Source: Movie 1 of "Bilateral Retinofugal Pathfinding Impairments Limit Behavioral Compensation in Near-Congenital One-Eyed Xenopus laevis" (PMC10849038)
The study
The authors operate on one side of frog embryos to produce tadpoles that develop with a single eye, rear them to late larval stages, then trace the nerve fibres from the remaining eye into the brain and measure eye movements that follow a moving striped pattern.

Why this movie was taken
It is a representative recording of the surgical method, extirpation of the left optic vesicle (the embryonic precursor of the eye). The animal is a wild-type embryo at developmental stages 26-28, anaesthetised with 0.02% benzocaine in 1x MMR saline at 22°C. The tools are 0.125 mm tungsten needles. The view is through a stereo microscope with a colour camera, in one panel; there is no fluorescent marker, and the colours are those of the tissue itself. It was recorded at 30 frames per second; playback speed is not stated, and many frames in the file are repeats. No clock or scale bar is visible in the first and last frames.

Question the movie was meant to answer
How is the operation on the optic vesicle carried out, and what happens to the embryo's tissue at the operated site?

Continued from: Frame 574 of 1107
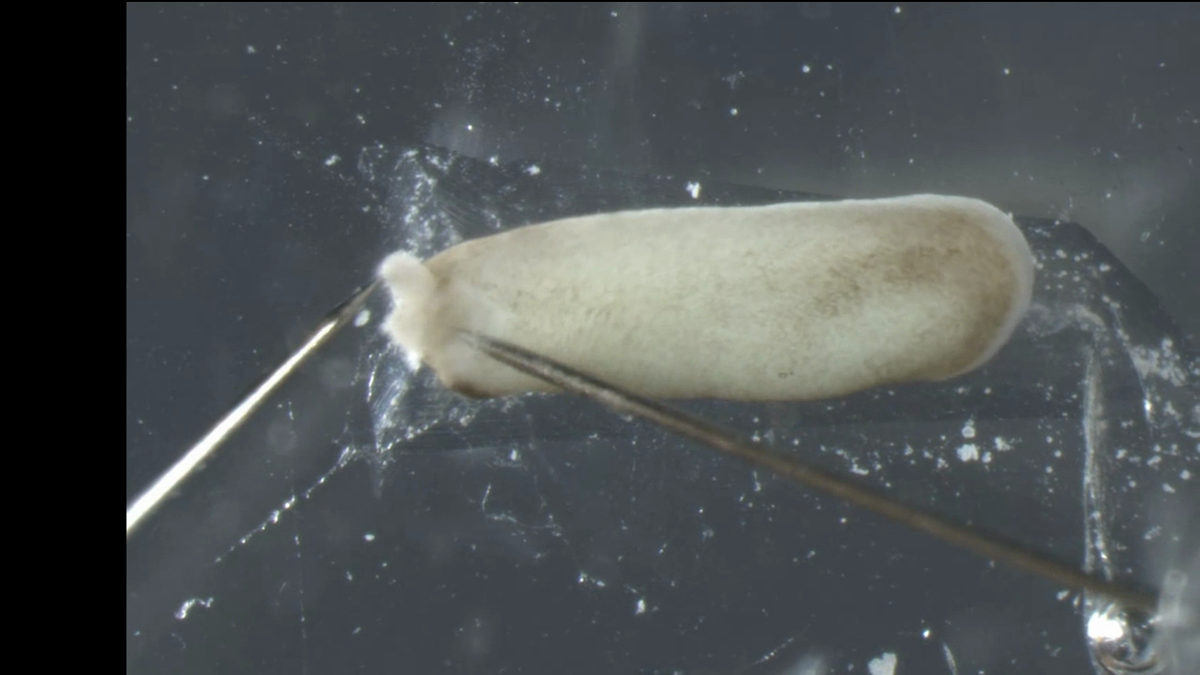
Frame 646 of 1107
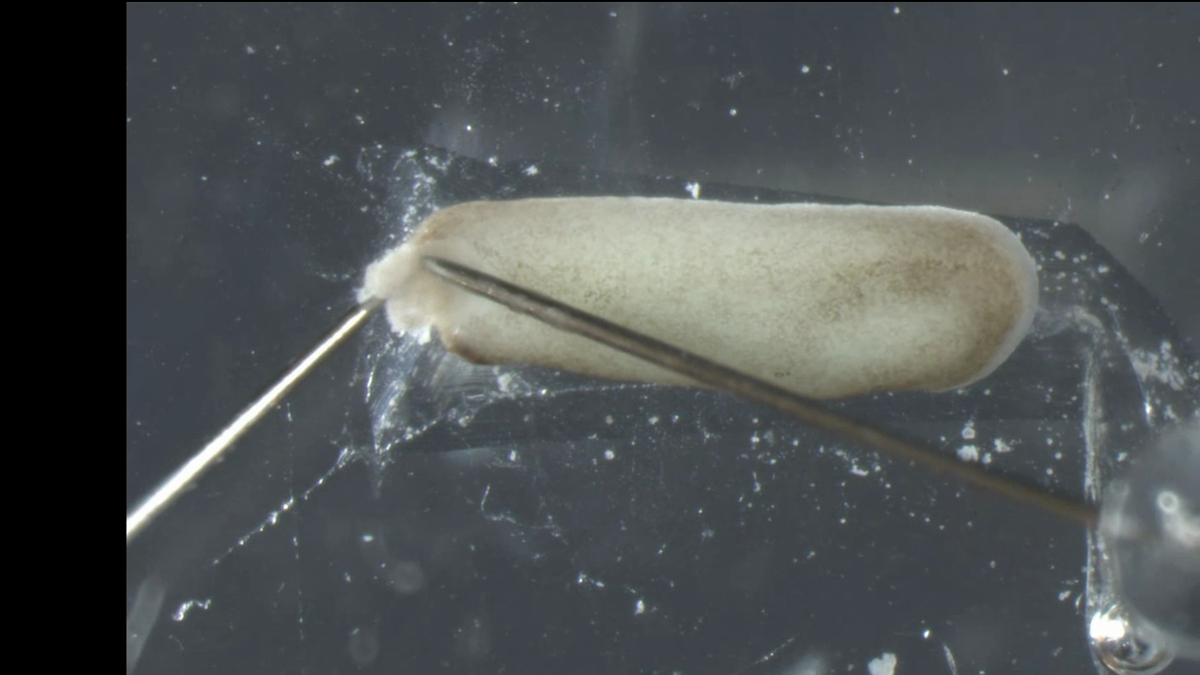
The embryo's exposed tissue is starting to fray, although most of it stays attached to the head. When the front needle backs off, a thin strand stretches between its tip and the lobe, which stands out as a pointed cone; the strand then breaks up into a sparse trail of fine particles in the water. It is probably torn cells, matrix or mucus. Repeated contacts then make the lobe shorter and ragged, with fine tags at its tip and lower edge. A small white clump beside the needle tip is probably a tissue fragment carried on it. Cell adhesion therefore seems to be failing locally, while the rest holds as a sheet and no large cell cloud spreads.

The ragged bulk looks less like a clean epidermal flap, so torn optic vesicle neuroepithelium or head mesenchyme may be mixed with skin, but their similar paleness prevents a firm identification. The rear needle ends on the upper side of the head, just behind the lobe's base, possibly to free its remaining attachment.

The head swings back once the load eases, and the trunk shows no visible flexion. Complete vesicle removal is still not evident.

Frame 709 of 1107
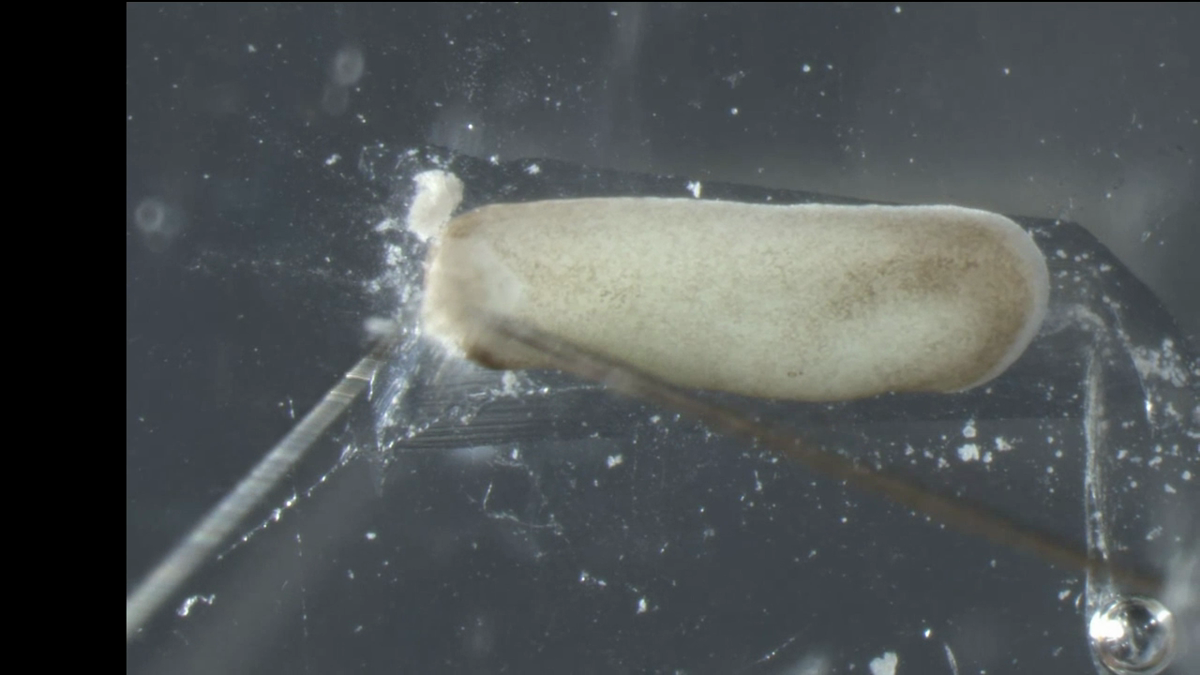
The embryo's displaced tissue is nearly cut away but has not left the head. The front needle works the lobe dorsally against the rear needle, its base narrows, and a quick outward pull lifts it from most of its base and draws a thin strand between lobe and needle. It settles as a compact white lump beside the upper front of the head. The needles probably sheared most of the attachment, the clearest step so far toward extirpation. The lump keeps its shape, so its cells still adhere to one another. It shifts slightly with the head at the end, so a tether, or simple sticking, probably still holds it.

The lump may contain epidermis, optic vesicle neuroepithelium and mesenchyme, but nothing visible shows how much of each, or that any vesicle has been removed. The head front is now blunt, with a pale area behind it and a ragged margin toward the cement gland: the wound remains open. No large cell cloud or yolk leak appears, and the trunk keeps its shape without flexing, consistent with local damage and continued anaesthesia.

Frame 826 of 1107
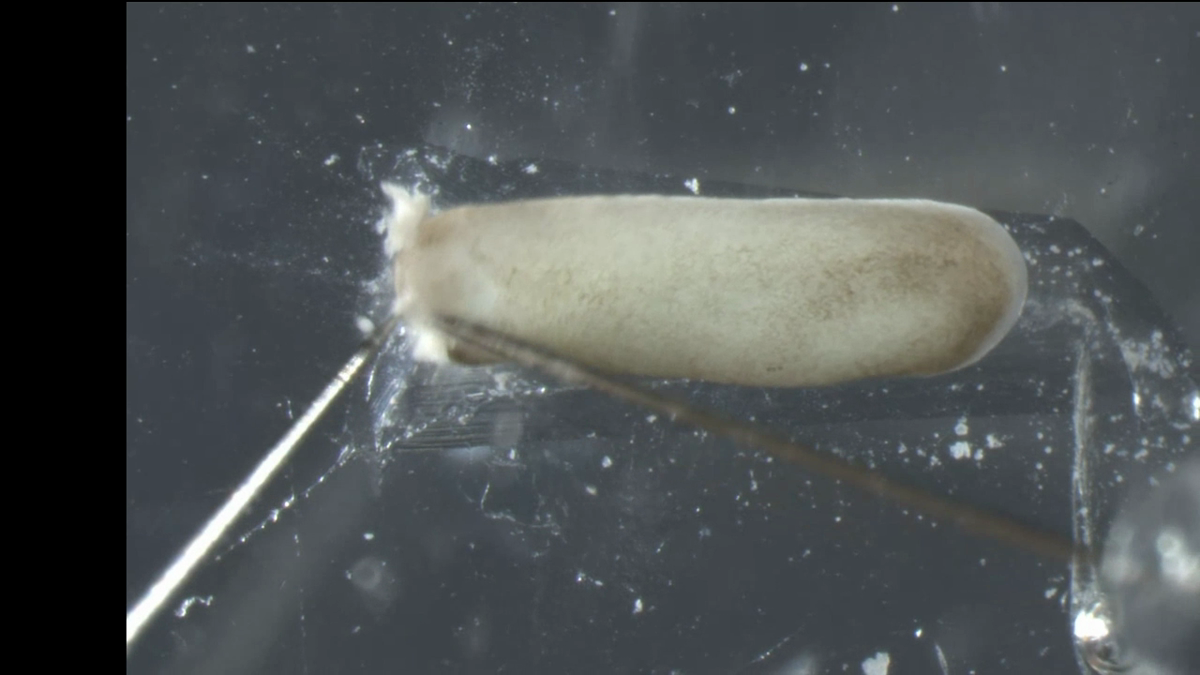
The embryo's wound now yields a second mass of pale tissue, so the extirpation is not complete. The first lump still moves with the head as the embryo shifts forward, and becomes more ragged without drifting away; it is probably tethered, although sticking remains possible. Meanwhile the front needle draws tissue at the wound's lower front edge into a blunt bulge, then a point. When the needle backs off, a compact white lobe remains just above the cement gland, and both tips return to it.

This lobe is probably vesicle neuroepithelium or mesenchyme drawn out from beneath the peeled skin, though the turned-out wound margin could look similar. Clearing remnants would matter: in other work, stage 27 *Xenopus* embryos regrew a functional eye within 4-5 days of losing much of it (PMC6518849).

The pale area behind the blunt head front shows no clear closure. The trunk does not flex and no large cell cloud spreads, so the damage still looks local.

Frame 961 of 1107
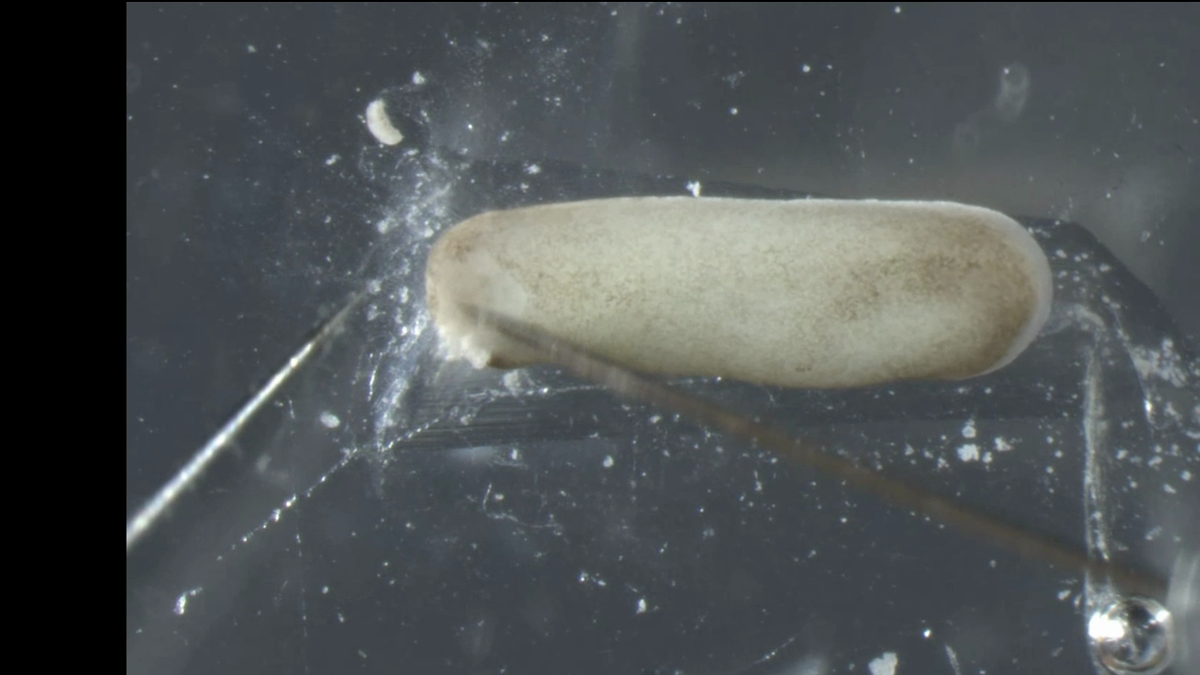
The embryo now loses tissue completely, in two separate pieces, the clearest sign yet of extirpation. The lobe above the cement gland first bulges into a compact, curved body, and the two tips close on its base. It then appears on the rear needle over the upper head, gone from its old place, is dragged back across the wound, and is flicked away beyond the dorsal front of the head. It stays there, about a thirteenth of the embryo's length. Moments later a single stroke of the rear needle sweeps the first lump off as well. It lies free beyond the back as a ragged disc, roughly three times the curved piece's area, until it leaves the view.

The broad, frayed disc probably includes the peeled epidermis, whereas the smooth, compact piece better fits optic vesicle wall, but curled skin could look alike. In other work, a stage 27 eye cut around its outline lifts out intact, yet about 17% of it stays behind (PMC13174602). Whether any vesicle cells remain here cannot be seen.

The head front is rounded and pigmented as soon as the lump goes, so much of the earlier bluntness came from attached tissue. A pale, frayed margin remains above the cement gland, and the wound shows no clear closure. The trunk remains straight and still.

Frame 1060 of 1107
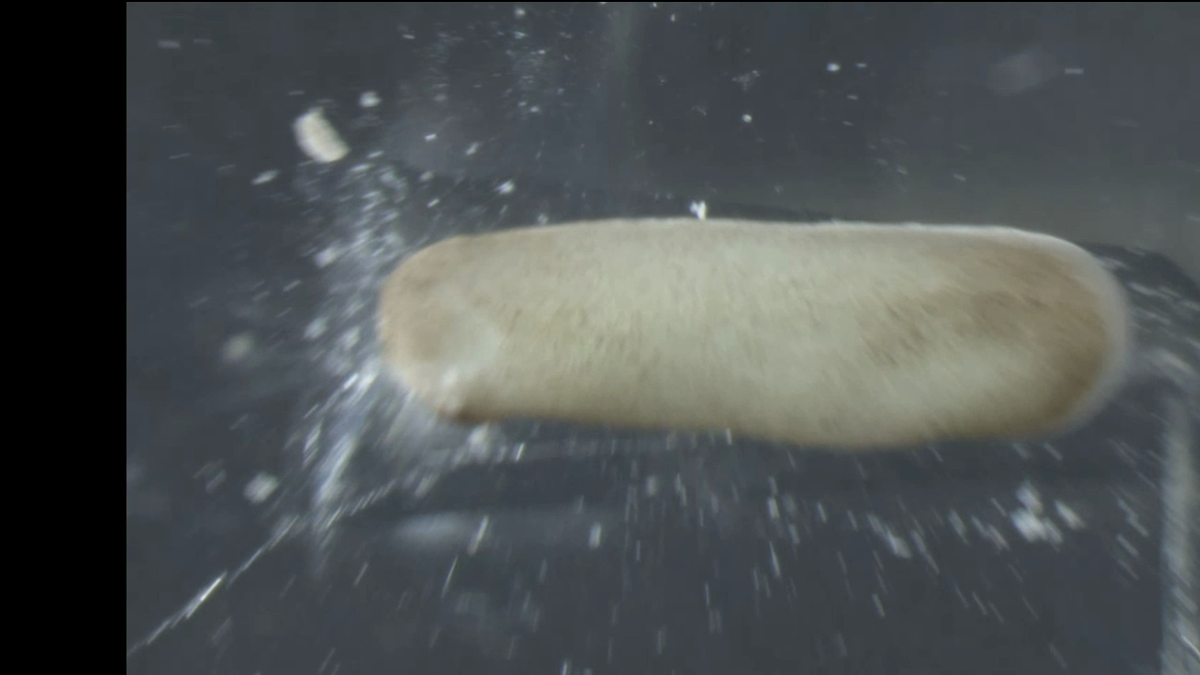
The embryo loses most of the frayed tissue at the wound edge and is then left alone with the site still open. The ragged white fringe above the cement gland shrinks to a few small tags as the needles press and draw along it, moving in and out of view. The surgeon is probably clearing remnants or tucking the torn margin back, and the frames do not separate the two.

Once the needles leave, the head keeps its rounded front and the cement gland stays attached, so no pull was needed to hold that shape. A pale, angular area remains on the side of the head, without the speckled pigment of the flank and with a sharp rear border. This fits missing epidermis over paler deep tissue. In other work, tailbud *Xenopus* wounds were about 97% closed after 3 hours, helped by an actin-myosin ring at the edge (PMC12917100), but no closure is evident here.

The curved piece stays separate, supporting true removal of tissue. The embryo's larger size at the end is a zoom, not swelling, and it still shows no flexion.

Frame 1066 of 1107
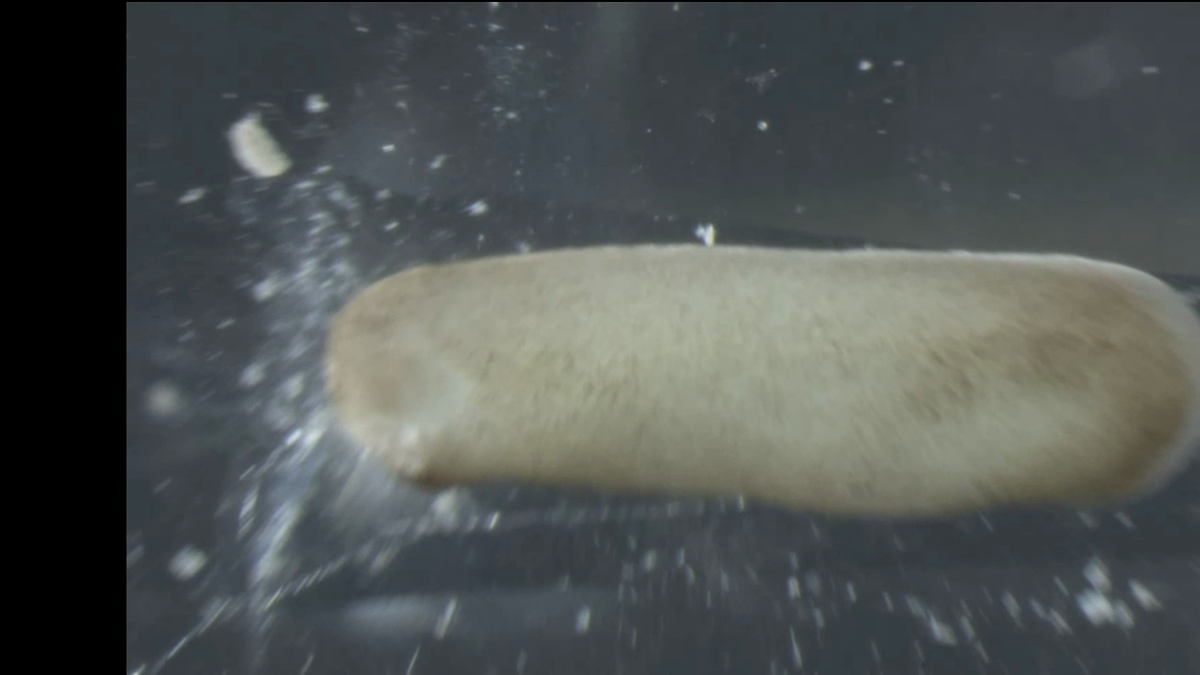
The embryo does not visibly change over these six frames, about 0.2 s of recording if playback is real time. It appears larger only because the zoom continues, with the detached curved piece and the surroundings spreading apart in step with it. The wound is therefore neither gaping nor contracting measurably. That is expected, because epidermal closure by actin-driven contraction and cell crawling takes minutes or longer in other *Xenopus* work.

The undisturbed wound keeps its angular rear border against the speckled flank skin, and no tissue bulges or leaks out of it. The deeper neuroepithelium and mesenchyme are probably still cohesive enough to hold the head's shape. A few small white tags remain just above the cement gland. They could be torn epidermal edge or deeper remnants, and the frames cannot show whether any vesicle cells remain.

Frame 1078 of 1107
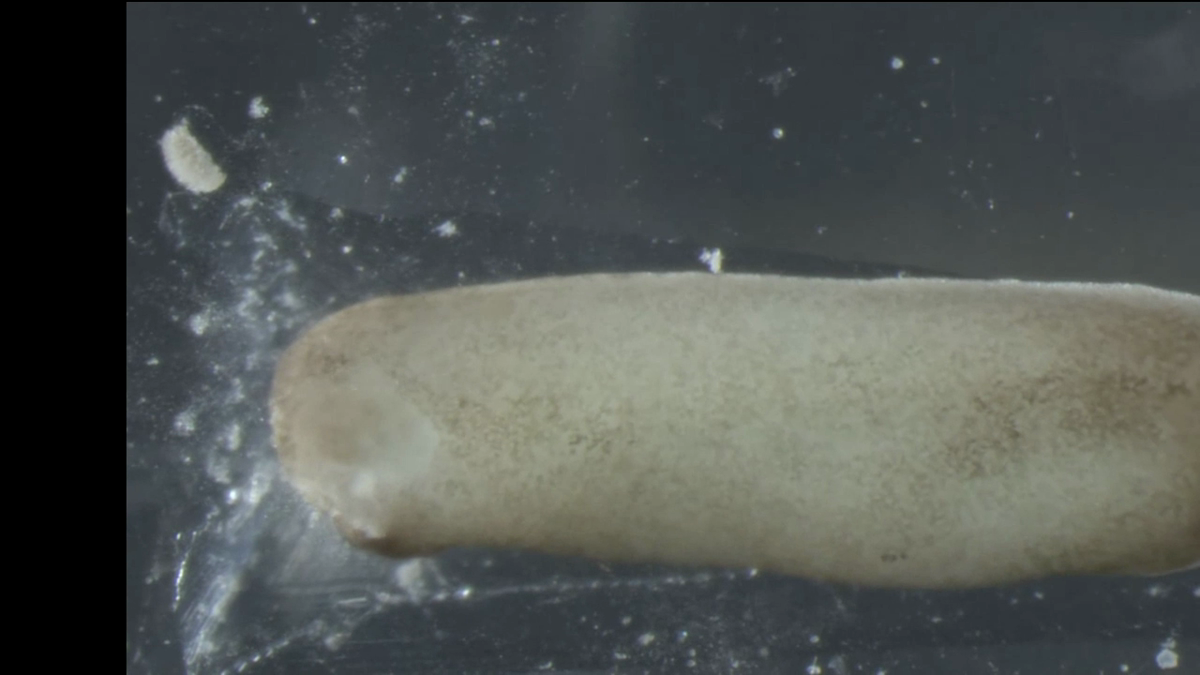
The embryo itself stays unchanged as the zoom ends and the view sharpens, but the operated site can now be read better. The wound has a tan centre bordered toward the trunk by a paler crescent, and the flank's speckled pigment stops sharply at that edge. The same two tones were there before the curved piece left the head, so they probably date from the peeling of the skin and do not by themselves mark a bed emptied of vesicle. The crescent may be deeper tissue or unpigmented inner ectoderm bared where the outer epidermis was lost. The centre may be forebrain wall, mesenchyme or remaining vesicle, tinted by maternal pigment. Depth cannot be judged from this view.

The detached piece is compact, granular and bean-shaped, roughly half to two thirds as long as the wound is wide. Its cells still hold together, which suits a piece of vesicle wall, and it is not all the tissue removed, since a larger ragged piece was swept out of view earlier. White tags persist above the cement gland. The wound border holds steady once the zoom stops, with no leakage or flexion, so closure has not visibly begun.

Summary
At stages 26-28 the future eye is a neuroepithelial pouch of the forebrain beneath pigmented epidermis. Removing it before retinal axons grow out leaves the brain with one eye's input. Times are file times at 30 frames per second; real duration is unknown.

Until about 7 s (frame 217), the anaesthetised embryo was turned passively, and its head dented and sprang back with the skin closed. At about 10.4 s (313) a needle stroke tore the epidermis over the vesicle, and the slit persisted (317-352). From 13 to 22 s (397-646) pale tissue was drawn out as a cohesive lobe, recoiled, stretched and frayed. By 23 s (677) it was a compact lump that still moved with the head, and a second lobe was drawn out above the cement gland (785-891). That lobe came free as a small curved piece by 30 s (911). The first lump was swept off at 31 s (921) as a ragged piece of about three times the area, and soon left the view. The needles then cleared or tucked the ragged margin and left by about 34 s (1030). The last views show a rounded head, an open pale wound and no visible flexion.

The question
The movie answers this partly. It shows the manipulation clearly: two needles position the embryo (1-217), tear the head skin (313), tease out pale tissue in two lobes (383-891), detach both (893-921) and work the margin (to 1030). The operated site loses its speckled pigmented surface and keeps a sharp border, while the head regains a rounded front (923) and the trunk and cement gland stay intact (1078). Only a sparse trail of particles appears (579-651), with no large cell cloud or yolk leak.

The movie does not establish which pale tissue was epidermis, vesicle or mesenchyme, or whether every vesicle cell was removed. It ends before visible closure, so healing and eye absence need later evidence.

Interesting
1. The head recovers its outline after pressing (217) and as soon as the attached lump is swept away (923). The remaining neuroepithelium, mesenchyme and skin may bear load elastically. Confidence is moderate, because tilt also alters outline. Measured indentation and release, before and after vesicle removal or with actomyosin inhibited, would test this.

2. The tissue stretches as lobes and leaves in two main pieces, one broad and ragged, one small and smooth (553, 911, 923). Cell adhesion seems to resist tearing better than attachment to the head, and the pieces may be mainly skin and mainly vesicle. Cohesion is well supported, tissue identity is not. Sectioning both pieces and staining for Rax or Pax6, epidermal keratin, cadherin and laminin would show what was removed and where it parted.

3. The wound has a tan centre and a paler rear crescent, already visible before either piece was detached (615), with white tags nearby at the end (1078). The crescent could be inner ectoderm bared by peeling, and the centre or tags residual vesicle; both are guesses, and lighting could contribute. In other work about 17% of a stage 27 eye stayed after removal and eyes regrew (PMC13174602). Immediate sections, eye-field lineage labelling and time-lapse over hours to days would test closure and regrowth.

